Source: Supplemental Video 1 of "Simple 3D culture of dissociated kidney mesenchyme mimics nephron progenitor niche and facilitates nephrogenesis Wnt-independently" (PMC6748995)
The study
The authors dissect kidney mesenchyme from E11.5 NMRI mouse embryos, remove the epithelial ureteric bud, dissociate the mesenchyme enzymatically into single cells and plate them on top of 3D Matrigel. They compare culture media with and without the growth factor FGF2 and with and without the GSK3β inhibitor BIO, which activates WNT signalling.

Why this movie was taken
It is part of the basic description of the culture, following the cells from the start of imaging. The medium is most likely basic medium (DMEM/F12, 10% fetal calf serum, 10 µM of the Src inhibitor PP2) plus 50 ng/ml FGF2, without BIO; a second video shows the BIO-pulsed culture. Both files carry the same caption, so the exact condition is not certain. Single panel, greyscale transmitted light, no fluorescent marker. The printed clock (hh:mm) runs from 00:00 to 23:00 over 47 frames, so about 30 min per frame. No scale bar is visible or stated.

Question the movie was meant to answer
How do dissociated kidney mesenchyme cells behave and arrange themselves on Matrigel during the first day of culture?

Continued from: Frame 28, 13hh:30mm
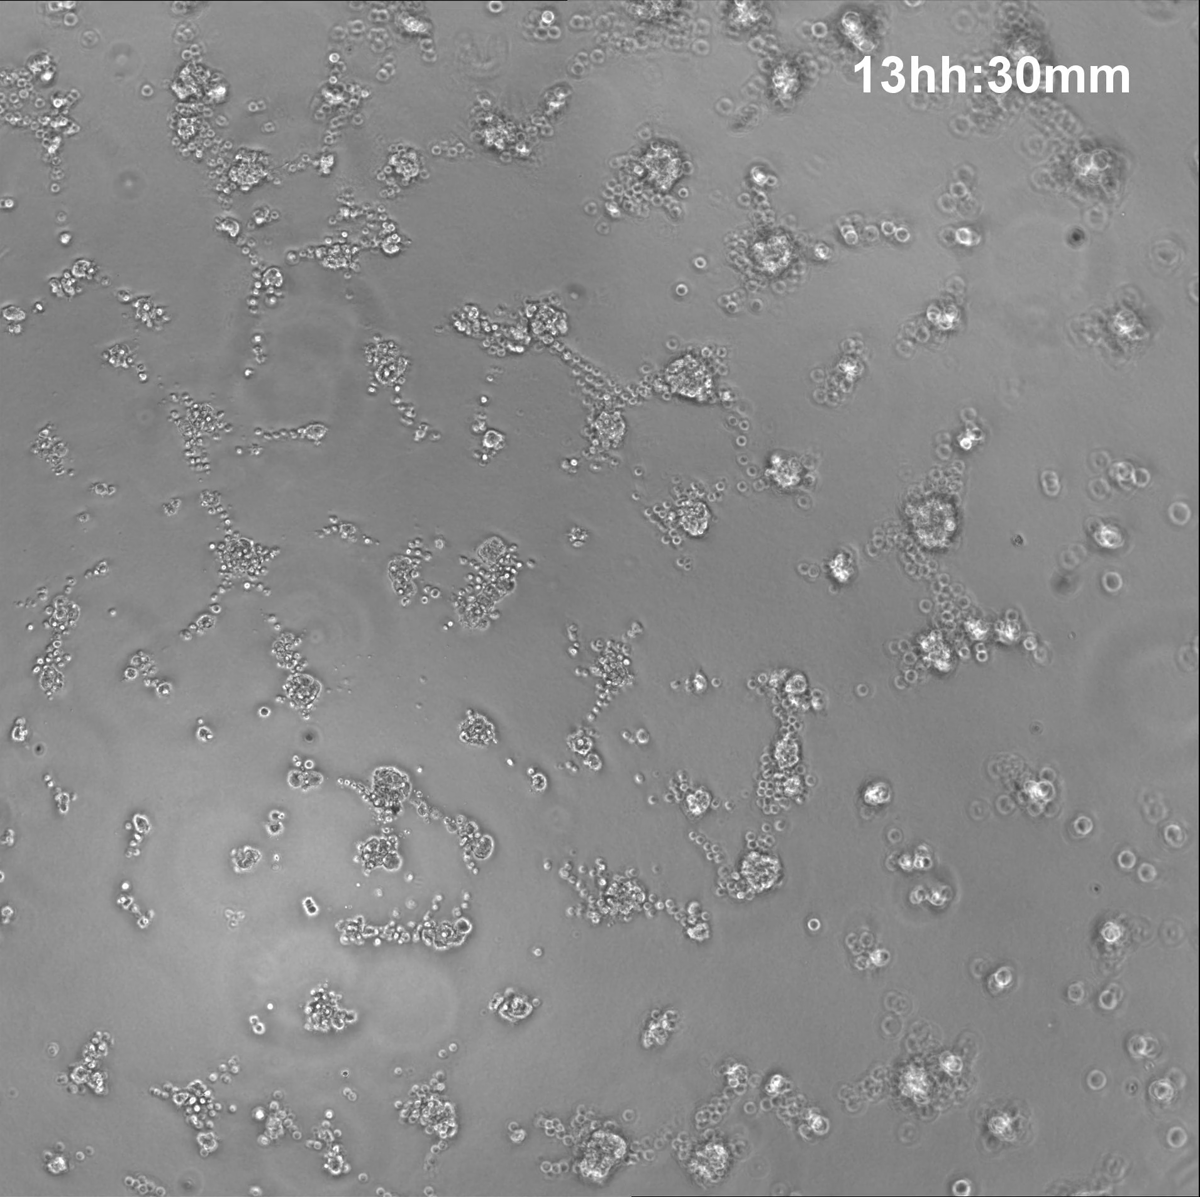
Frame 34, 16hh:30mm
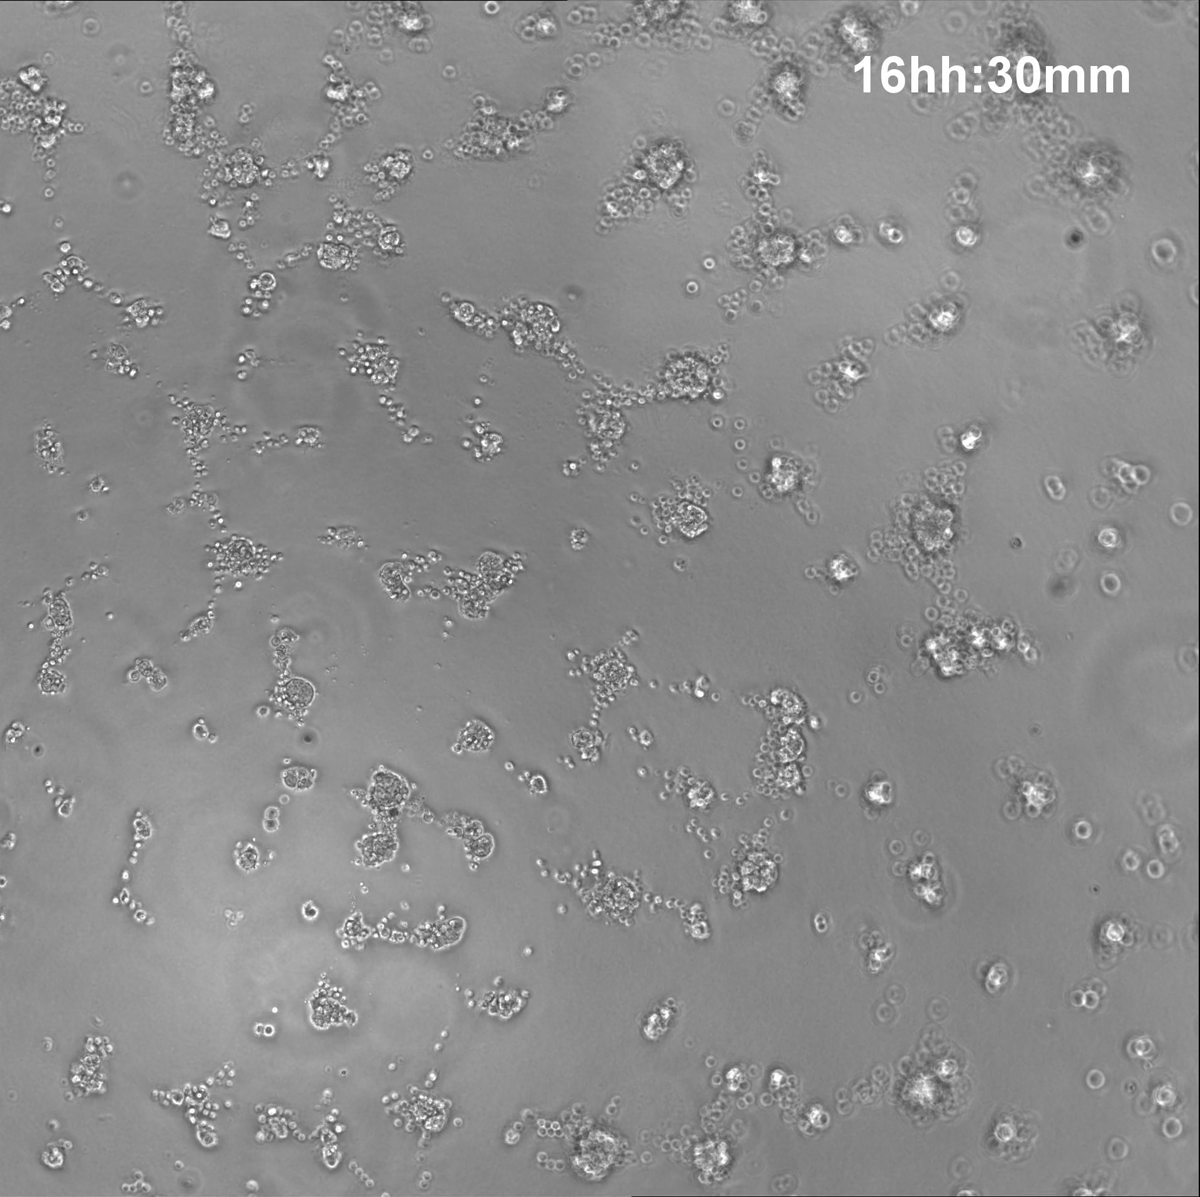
The mesenchyme cells are now mostly consolidating in place: most large aggregates barely move, while nearby cells gather into them and gaps of only a few cell widths are bridged. Toward the sparser side, the smooth node and the small cluster below it, separated at 13:30 by little more than loose cells, become joined by a waist of cells. The C-shaped arc's two limbs, parted at 13:30, are rejoined by short strings as the smaller limb tightens, so that break was reversible. In the blurred, deeper region a row of bright nodes closes up beneath the largest aggregate there, though the bridge between them thins.

One mixed aggregate on the sparser side also sorts itself. Its core becomes a round, sharply edged mass, while loose round cells collect on the opposite flank. Stronger adhesion in the core than in the loose cells would explain this, but those cells could instead be late-joining or dying. Elsewhere a lobed mass gathers into one node and leaves its outer group on a thin link. Short-range adhesion and actomyosin contraction probably drive these changes, with cells possibly bridging gaps by crawling or gel traction.

Many round cells remain outside the cores. There is no obvious wholesale disintegration, which fits continued survival, but transmitted light cannot establish viability or FGF2's role. No lumen is evident.

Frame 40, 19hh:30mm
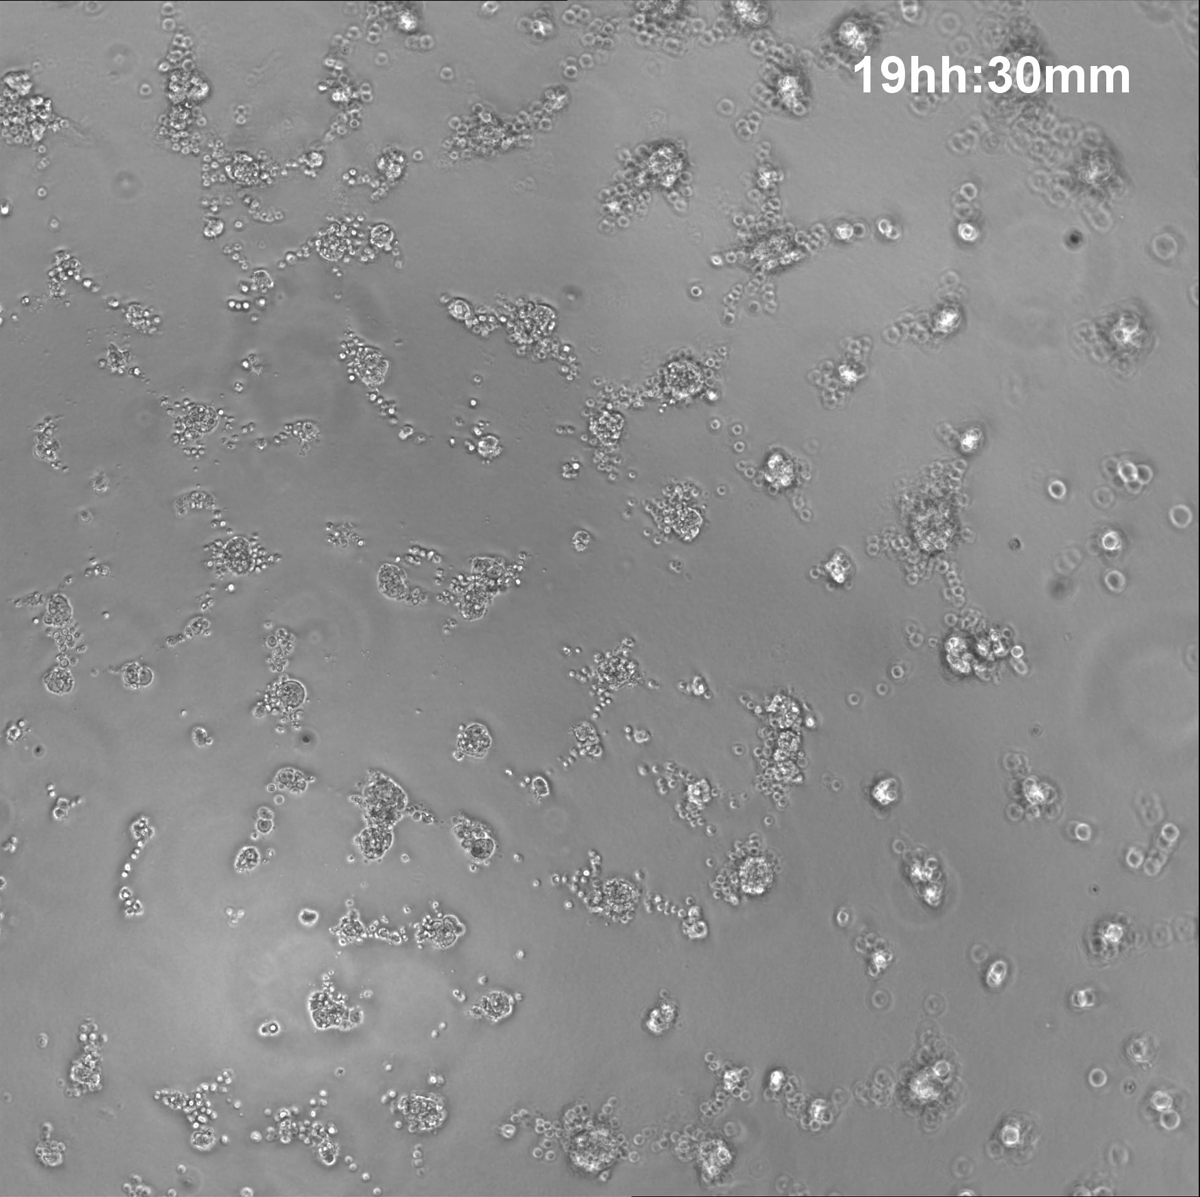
The mesenchyme cells keep consolidating locally while weak links between aggregates fail. In a stacked pair of aggregates toward the sparser side, the narrow waist fills in gradually and the boundary between them becomes less distinct, consistent with fusion under effective surface tension. Their smaller neighbour rounds up and its link to the pair thins to a gap. Just below, the longer end of a strand gathers into a compact cluster, leaving only loose cells as a bridge, and a ragged trio nearby also tightens. Adhesion and actomyosin contraction probably drive both the rounding and the loss of links.

Elsewhere, two adjoining groups in the upper network become one mass, whereas a vertical cord near that side breaks. One fairly round aggregate in the upper part of the field becomes elongated and looser at its edge, so even larger aggregates are not permanently sealed. This weakens the earlier idea of a firm divide between cohesive and deformable clusters; neighbour pull, crawling or declining adhesion could explain it. Many fringe cells remain round, and no lumen is evident.

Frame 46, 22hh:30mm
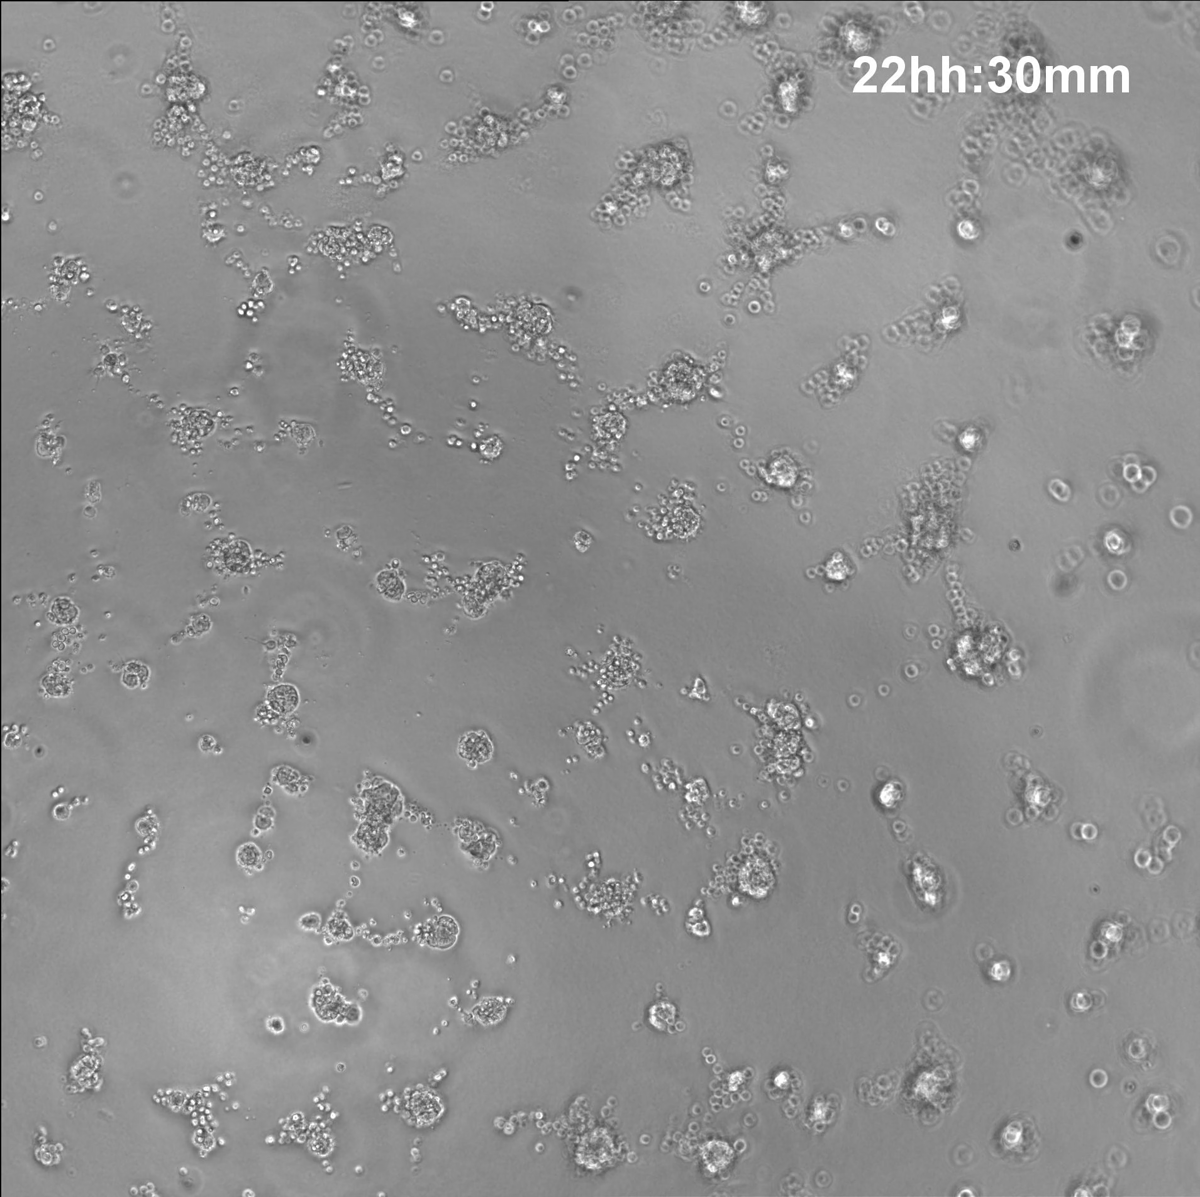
The mesenchyme now settles into a patchwork of separate aggregates that keep compacting, with fewer links between them. The chain between the stacked pair of ragged clusters below the field's centre narrowly breaks. In the row under the largest fused pair, a lone group joins its neighbour and the end node rounds up with a smooth rim, consistent with adhesion and actomyosin tension.

Thin bridges do not always fail first. In the blurred, deeper region, two bright nodes gradually merge into one mass, while the big aggregate above lengthens toward clusters at both ends and its narrow chain survives in single file. Pull from neighbours or gel traction could stretch it, though crawling cells would look similar.

One round-cored aggregate near the centre again becomes ragged as its side chain breaks, so cohesion remains reversible. Loose cells persist, and after almost a day compaction has produced no visible lumen or tubule. That does not show whether the cells received a WNT signal. In other work WNT activation first makes purified nephron progenitors aggregate through cadherins, before an epithelial vesicle forms (PMC11463967), so aggregates without lumens fit either condition.

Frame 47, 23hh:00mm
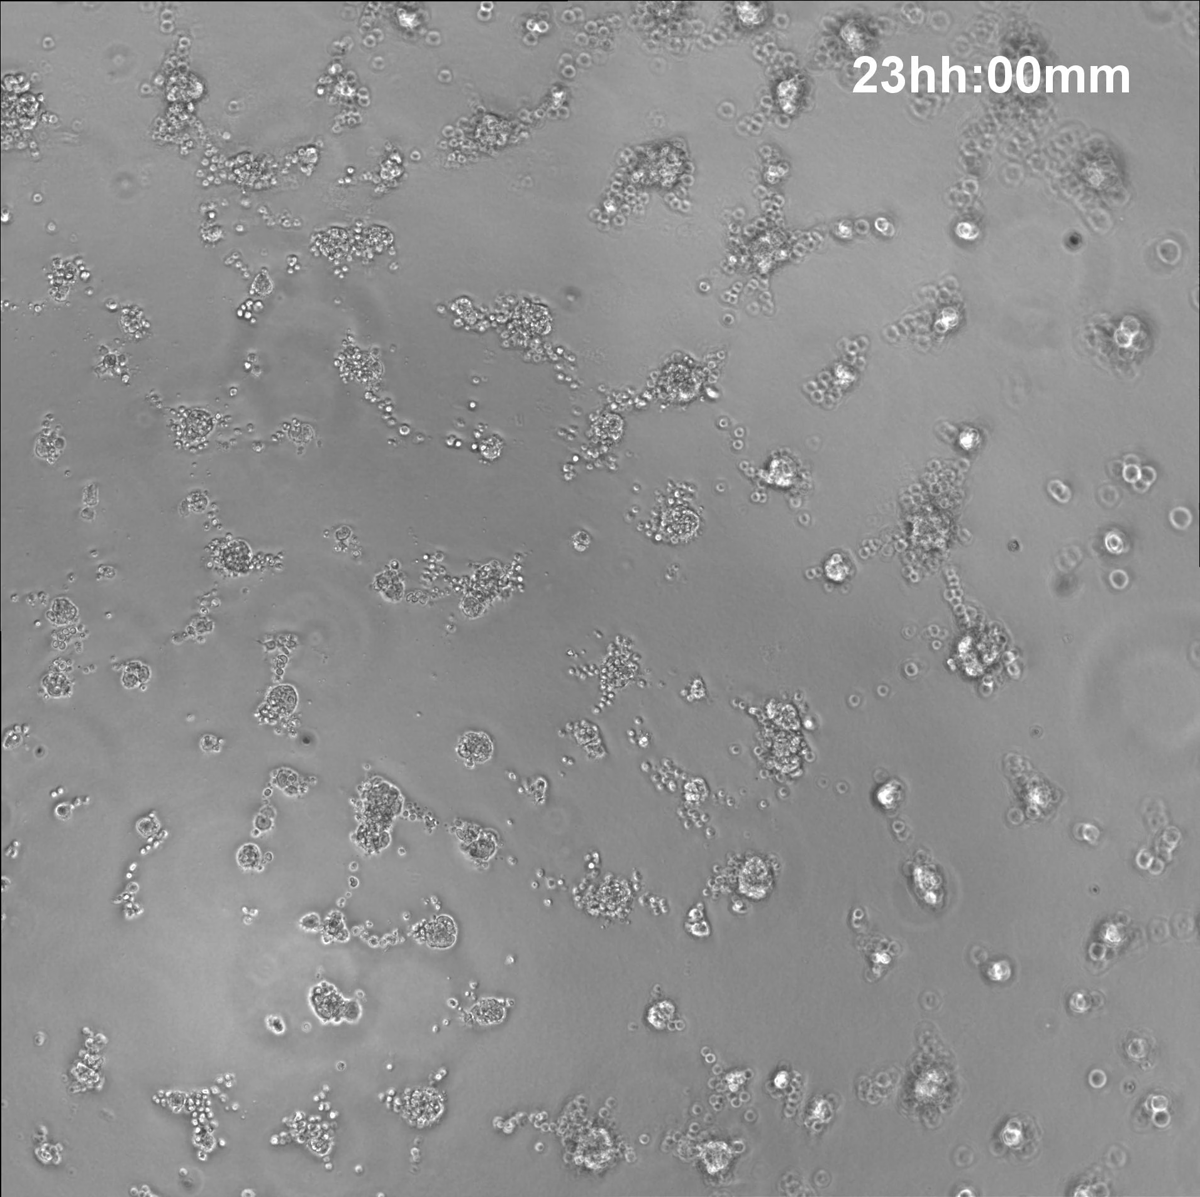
The mesenchyme ends its first day with a nearly stable layout of separate aggregates. Local patterns now change only about a third as much in half an hour as they did at the start, and most chains and distant single cells barely move, so further merging probably requires cells within reach of one another.

Small adjustments still run in both directions. The ragged cluster below the field's centre looks slightly rounder, while a smooth aggregate beside a larger ragged one becomes lumpier; both have wavered in this way over the previous two hours, so neither is a clear trend. The clearest change is in a cluster near the bottom edge, which had a rounded core at 21:30 and has since stretched out. Pull from neighbours, rearrangement within the aggregate or weakening adhesion could each explain this loosening.

This movie therefore shows self-aggregation without the ureteric bud, not nephron formation.

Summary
Freed from the ureteric bud and from one another, the kidney mesenchyme cells begin as round cells in loose patches, short chains and singles (00:00). They rebuild contacts mainly with cells within reach: by 02:30 patches join and start to round up, and by 05:30 cords and open loops link many groups. Contraction works from the start. In the sharply focused part of the field the cell-covered area falls by nearly 30% by 09:00 and then changes little, and until about 07:30 cells and inert particles on opposite sides creep inward together. As that wide pull fades, cords gather into nodes, neighbouring nodes fuse, and weak bridges break, including the open ring by 13:30. After 16:30 most aggregates stay in place while tightening or fusing locally, leaving a patchwork of compact aggregates, ragged clusters and residual chains at 23:00.

Cadherin adhesion and actomyosin tension are the likely drivers, opposed by anchorage or neighbour pull. Gel traction probably contributes early, and crawling may help bridge gaps. The process is reversible, because some rounded aggregates loosen again. Many cells remain round and outside the cores, and no lumen or tubule is visible. Survival is plausible but unmeasured.

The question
Dissociated mesenchyme cells self-assemble on Matrigel within a day, without the bud. They pass from loose patches (00:00) through a transient network of cords (05:30) to separated, partly fused aggregates (13:30, 19:30, 23:00). They do not form a spread monolayer, and distant singles are mostly left out.

The movie answers this clearly for overall arrangement, but only partly for behaviour. Unlabelled cells at 30-minute intervals cannot be followed reliably inside clusters, so division, death and cell identity remain unresolved. Nor can it show what FGF2, PP2 or WNT activation contributes. The companion movie starts much denser and forms larger, rounder spheroids with thick rims, alongside flat, spread cells, but it differs in density and perhaps in medium. In other work WNT activation itself makes purified nephron progenitors aggregate through cadherins, while weakly stimulated ones stay dispersed (PMC11463967), so aggregation here neither proves nor excludes a BIO pulse.

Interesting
The gel surface seems to contract during the first hours. Particles in cell-free gaps move inward, like the cells, by roughly one to two cell diameters by 07:30, and the cell layer narrows by about 4% along one axis. The movement is measured, its cause is not: cells may pull the matrix, or the gel may settle. Beads in the gel, with and without cells and a myosin inhibitor, would decide.

Rounded aggregates can loosen. One in the upper field is round at 13:30, elongated by 19:30 and ragged with radiating cells at 23:00. Cells may be pulled out, migrate out or lose adhesion. The change is clear, its cause is not. Tracking sparsely labelled cells with a live death dye, with and without a myosin inhibitor, would help separate these.

Compact cores keep a fringe of round, loose cells, and between 13:30 and 16:30 one aggregate sorts into a smooth sphere with loose cells on one flank. The fringe could be a less adhesive population, perhaps stromal, or dying or late-joining cells. The pattern is clear; identity is a guess. Six2 and Foxd1 lineage reporters, cadherin staining and a death marker would test it.

